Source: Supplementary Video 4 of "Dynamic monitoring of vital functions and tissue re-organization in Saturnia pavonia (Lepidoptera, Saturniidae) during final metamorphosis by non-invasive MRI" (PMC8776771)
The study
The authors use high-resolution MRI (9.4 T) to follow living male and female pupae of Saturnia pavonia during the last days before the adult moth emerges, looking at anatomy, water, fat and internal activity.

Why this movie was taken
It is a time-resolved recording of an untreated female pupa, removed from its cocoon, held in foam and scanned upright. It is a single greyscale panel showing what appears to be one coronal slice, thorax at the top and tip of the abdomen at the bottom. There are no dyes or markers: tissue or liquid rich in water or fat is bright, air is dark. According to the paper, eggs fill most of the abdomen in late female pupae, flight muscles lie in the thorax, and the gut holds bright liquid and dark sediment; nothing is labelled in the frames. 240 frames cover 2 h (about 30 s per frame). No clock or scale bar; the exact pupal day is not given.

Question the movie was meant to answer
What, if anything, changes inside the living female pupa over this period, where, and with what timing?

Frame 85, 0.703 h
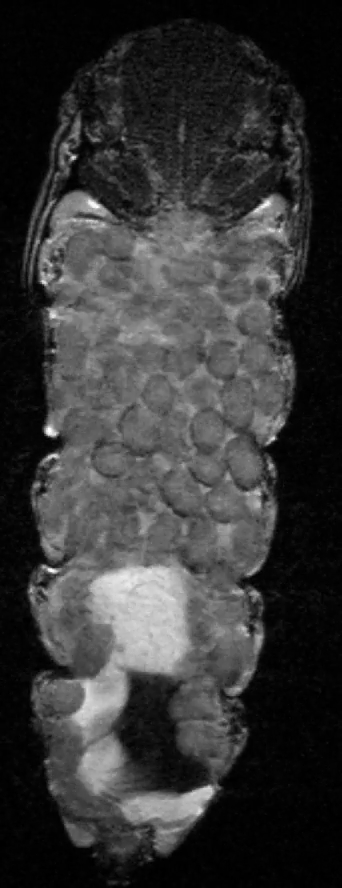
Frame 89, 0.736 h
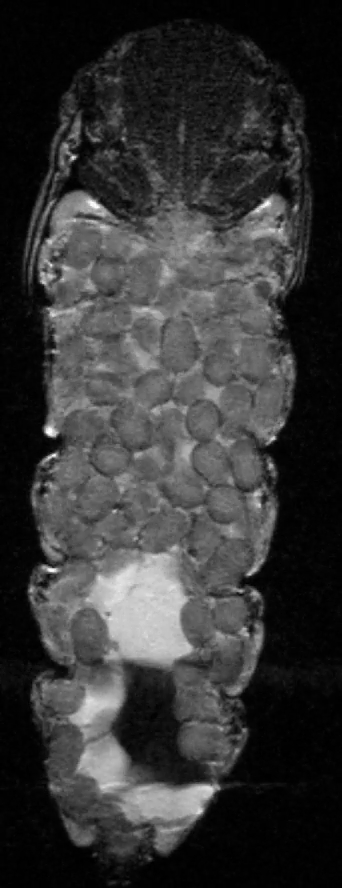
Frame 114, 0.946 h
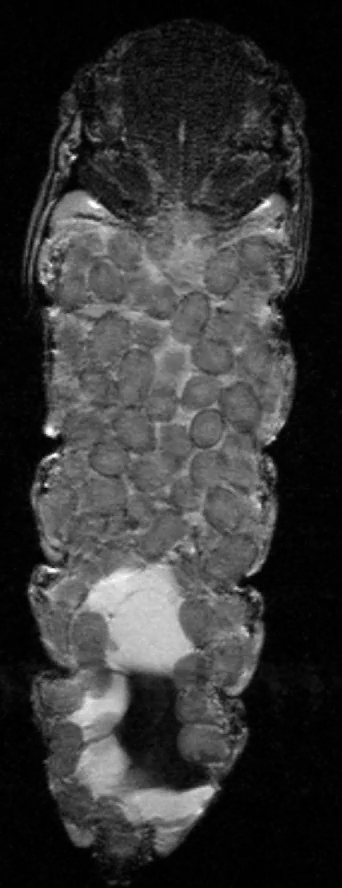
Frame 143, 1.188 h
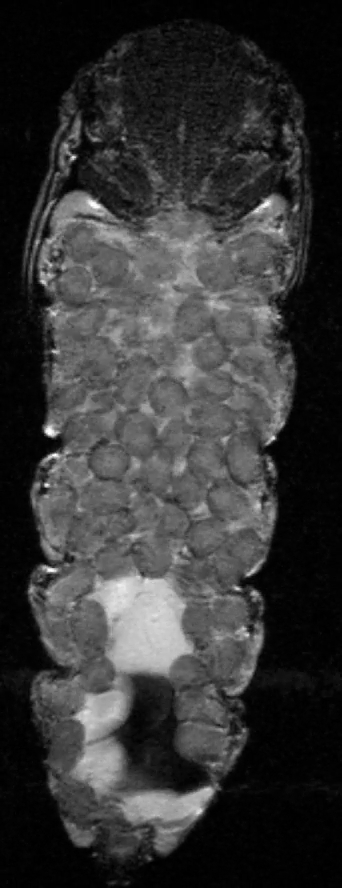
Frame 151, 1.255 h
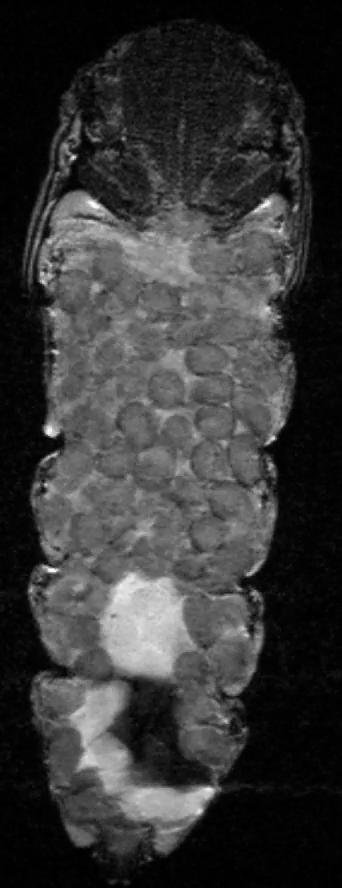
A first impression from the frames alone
Hindgut contents bob along the body axis while neighbouring eggs stay still. Seen: the upper and lower sediment edges move together by up to about a quarter of an egg diameter, often reversing between consecutive frames, while flanking eggs keep their places. The tail pool thins or thickens with the lower edge. Similar bobbing occurs before the first bout and during the long rest before 1.84 h. Inference: a second movement system acts on the gut, perhaps its wall muscle or pulsing haemolymph, separate from whole-abdomen squeezing. The 30 s sampling probably aliases its real rhythm.

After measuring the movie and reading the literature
Waste sac bobs inside a resting moth pupa
In one female moth pupa, the dark waste-filled sac near the tail shifts up and down by a fraction of a millimetre from one 30-second image to the next, while the tissue patches beside it that hold eggs stay put.

Two limits come first. This is one female, and nothing here tests what drives the motion: there is no heart gating, fast sampling, second slice or drug.

Late in development the female moth stores waste in a swollen sac near the tail. Here it appears as a dark block of sediment, with bright liquid above and a bright pool below. The first reader saw that block bob while eggs beside it stayed still. The pixels bear this out.

In frames 112-124 the upper and lower edges ranged over 10 and 12 pixels and moved together (r 0.81), while patches of neighbouring eggs moved by less than 0.1 pixel SD. Over 191 frames between egg-moving bouts the edges correlate at 0.78, against a permutation maximum of 0.28, with almost no link to egg patches. The correlation is positive in 12 of 12 rest periods, 0.48 to 0.94. It is not uniform: undetrended frames 88-106 gave only 0.40, p 0.089. The gap between edges varies by 1.5 pixels SD, so the block is not rigid. When it moves tailward, the tail and left pools shrink and the liquid above expands, though the tail-pool link is partly built in.

The motion is too fast for this movie. Positions carry no memory from frame to frame (lag-1 autocorrelation 0.05 and 0.01). Fluctuation outside the body peaks near the two edge rows, as motion within a frame would cause, although the background mean is also raised elsewhere.

Independence from the egg-moving bouts is seen in this slice; a separate gut-muscle system is inference. The heart, at about 20 beats a minute, would alias too. In the gated male movie the gut tip ranged 1.3 pixels per beat, weak evidence because sex and perhaps stage differ. A rocking sac cut by one slice is not excluded.

None of three other movies opened shows the bobbing clearly. In the male ventilation movie the tail-end gut edge is steadier at rest (0.25-1.2 pixels), yet its blurred sediment top is not (2.3-3.0 pixels), so absence in males is not established. Sediment in two more males moves and could not be separated from ventilation.

The paper presents this movie only as egg movement, and describes gut contraction and lifting in ventilating males. Gut peristalsis in a living pupa was already seen by faster MRI in Manduca. What remains new is small: a waste-filled sac shifting between bouts against still egg patches, in one animal. Fast single-line MRI with heart gating would separate gut muscle from heart.

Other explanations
1. Heartbeat or pulsing haemolymph (about 25%). For: about 20 beats per min would alias at 30 s; tail pool and left pools co-vary (r 0.80). Against: in the gated male cine the gut tip ranges 1.3 px while the dorsal heart border ranges about 5 px; weak, since that male is another sex and perhaps stage.
2. Small ventilatory or extracardiac pressure pulses between large bouts (about 15%). For: the paper shows gut lifting with ventilation in males; the male sediment-top tracker is not still at rest (2.3-3.0 px). Against: egg patches and cuticle still to about 0.1 px.
3. Rocking or through-plane motion of a tilted sac that only looks axial. For: single slice, upper edge sometimes tilted, edges not fully rigid. Not excluded; it would still be sac motion, but not bobbing.
4. Artefact: field drift, susceptibility shift, vibration (about 10%). Against: neighbouring patches and pool floor nearly steady. Passive sloshing from gradient vibration was not tested.
5. Whole-body or egg-mass shift: rejected by checks.

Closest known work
Nearest: PMC3061581 (opened, passages). Fast MRI of Manduca sexta pupae shows a gut peristaltic wave moving posteriorly, frames 316 ms apart, plus heart flow and air-sac compressions. Same: pupal gut motion by MRI. Left as new here: displacement of a sediment-filled sac against still flanking egg patches, between bouts, in one Saturnia female.
PMC8776771 (source, opened): gut lifting tied to ventilation in males; no between-bout gut motion found for the female.
PMC4900654 (opened, passages): Manduca rectal sac grows to fill much of the abdomen; anatomy, with midgut peristalsis mentioned; no bobbing in the passages read.
PMC2944847 (abstract only): mosquito abdominal contractions move haemolymph; bears on the pressure rival.
Caterpillar visceral pistoning is recalled from memory; searches did not return it.

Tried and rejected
Duplicate frames: none. Rigid shift or drift: patches steady to about 0.1 px. Chance edge correlation: rejected by permutation. Egg-mass settling: reservoir top r 0.04-0.07 to the edges. Edge noise: neighbouring columns disagree by 0.6-0.9 px SD. Rhythm from ghosts: no clear period in the background profile, so no rate is claimed. Upper-gut tracking in male movie 1 failed in one column (15.7 px) and was not used. Single-egg centroids: not tracked.

